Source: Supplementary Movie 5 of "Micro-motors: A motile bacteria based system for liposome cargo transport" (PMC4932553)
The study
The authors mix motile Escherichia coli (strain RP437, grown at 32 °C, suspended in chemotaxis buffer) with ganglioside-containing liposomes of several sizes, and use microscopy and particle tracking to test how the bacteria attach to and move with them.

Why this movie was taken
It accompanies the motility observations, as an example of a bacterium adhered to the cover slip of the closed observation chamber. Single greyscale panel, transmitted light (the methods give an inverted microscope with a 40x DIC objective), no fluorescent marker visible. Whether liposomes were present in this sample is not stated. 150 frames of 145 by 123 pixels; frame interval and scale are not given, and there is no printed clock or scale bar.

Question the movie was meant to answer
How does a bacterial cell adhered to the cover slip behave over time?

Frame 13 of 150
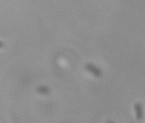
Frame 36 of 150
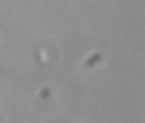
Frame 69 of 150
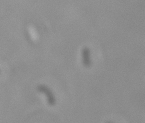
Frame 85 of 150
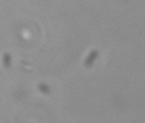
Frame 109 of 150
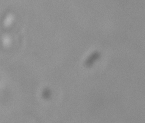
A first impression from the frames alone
After the slip the cell turns at a near-constant half speed, then appears to jump back to full speed. Read from the contact sheets, the central cell turns about 13-15° per frame from about frame 64 to 73. It then covers about 130° between frames 73 and 77, roughly 32° per frame, and stays near 27-30° afterwards. This looks like two levels rather than gradual recovery. In other work, a tethered motor under high load turns at a speed roughly proportional to the number of engaged stator units. Halving then doubling would fit loss and regain of about half the stators, for example two to one to two. A snag that drags and then releases, a temporary tilt toward the glass, or a change in how free filaments push would also fit. The pre-slip and post-recovery periods match (about 12-13 frames), so the motor or tether returned to the same state. The notes call this half pace but do not discuss the abrupt return.

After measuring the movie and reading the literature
Tethered bacterium stalls, crawls, then regains full speed
In one episode in one cell, a bacterium spinning on its anchor stopped for about six frames, turned at roughly half speed for about ten, then returned to full speed within at most about five frames; the cause was not seen, and a brief catch on the glass or a brief motor pause is likelier than loss and regain of half its motor units.

The movie shows an E. coli cell held to the glass near one end, spinning about its anchor like a clock hand. I measured its angle in every frame from the body axis and from the centroid; the two agree. For most of the movie it turns at 29 ± 6° per frame in one direction.

The first reader's description holds for one episode in one of two tethered cells. The cell slows over frames 57-59, slips back about 20°, stands still to frame 62, jumps forward 27°, then turns at a mean of 13.2° per frame through frame 73, without accelerating. Full speed follows. Two levels fit better than a ramp or an exponential, and a simulated ramp never gave so strong a preference in 400 runs. Two details need narrowing. A change spread over up to about five frames also fits, so this is not a proven one-frame jump. The ratio is 0.45-0.50 by window, with intervals from 0.33 to 0.64, so 'half' is approximate. A second tethered cell kept spinning through the stall and the first slow frames, which rules out a camera fault there; it could not be read later. The rod did not foreshorten and its pivot stayed put to about half a pixel.

The cause is untested. The test that would decide it, labelled stators or filaments in many cells at a known frame rate, cannot be run here. Loss and regain of stators is possible but unlikely: tethered motors were estimated to carry about ten units, each worth about a tenth of full speed, and to rebind slowly, most slowly from a stop (Salmonella). The time scale here is inferred, because no frame rate is given.

A passing catch on the glass or a motor pause is likelier, but several measurements sit awkwardly with a catch. Jitter during the stall was not suppressed (SD 9.3 v 5.9, p=0.07). Jitter in the slow phase equals baseline, borderline against doubled drag (p=0.066). A swimmer that struck this same cell later slowed it only to 0.79, whereas the second cell ran at 0.48 with a swimmer nearby. No obstacle is visible.

The source paper says only that some bacteria rotate because they adhere to the cover slip; none of its four figures or its supplement plots rotation. The nearest study opened reports pauses and reversals in untreated tethered E. coli. What is left as new is one roughly half-speed interval between a stall and recovery.

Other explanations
1. Stator loss and regain: about 8%. For: levels near 0, half and full; jitter unchanged in the slow phase, as expected if drag is unchanged; no tilt or fixed obstacle seen. Against: one event, ratio interval 0.33-0.64 covers many fractions; the +27 jump precedes the slow level; tethered high-load motors were estimated to carry about ten units, each adding about a tenth of full speed, with per-site binding about 0.08 per s and a slow first binding at stall (Salmonella). The timing argument assumes a frame rate of tens per second, which is not given.
2. Swimmer hydrodynamics: about 8%. A swimmer is in the field in 59-74 but more than 40 px away at the start.
3. Tilt or shifted pivot: about 7%. Length, contrast and pivot show no clear change, but slightly longer rods in 64-66 leave room for lying flatter.
4. Frame timing or dropped frames: about 3%. Excluded by the second cell only for 57-66.
5. Aliasing of a faster rotation: about 2%. It would need the stall to fall on a whole turn per frame.
6. Chance run of slow steps: about 1%.
About 1% is left for causes not listed.

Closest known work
Nearest: PMC10381017 (opened). Tethered E. coli, frame-by-frame orientation at 14 ms, two angular-speed states, occasional pauses and reversals in untreated cells, multiple tether points acknowledged. Same: pause inside steady rotation, same measurement. Left as new: a roughly half-speed phase between a stall and full recovery, in one cell.
PMC8163892 (opened): tethered Salmonella motors recover from zero in jumps as stators bind, with long waits at zero; also suggests pinning by obstacles. Differs: stators released by an imposed torque, about ten units, much slower.
PMC9426426 (opened): E. coli motor resurrection, torque linear in stator number. Differs: bead in magnetic tweezers, no spontaneous stall.
PMC8076557 (opened): review of delay then stepwise speed increments after voltage is restored. Differs: imposed energy loss.
PMC6079164 (opened): tethered-cell mean speeds; no stall and recovery trace in the passages read.
PMC6855561 (seen in search only): flagellar rotation in surface-attached Pseudomonas.

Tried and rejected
Gradual ramp or exponential recovery: rejected. One-frame jump: not established, widths to about 5 frames fit. Exact half speed: not established, interval 0.33-0.64. Clock fault: rejected for 57-66 only; step noise of the two cells is uncorrelated (r=0.12, p=0.20). Fixed snag angle: rejected. Tilt: no clear sign. Object at the cell: none seen; one gain setting saturated and was unusable. Second cell as a repeat: rejected, a swimmer image merges with it in 68-71 and lies beside it in 77-78, its radius is only 3.5 px, and its recovery is less well placed (step at 87, or 91 at the stricter penalty). Contact as a reliable route to half speed: not upheld, 0.48 in one cell and 0.79 in the other.

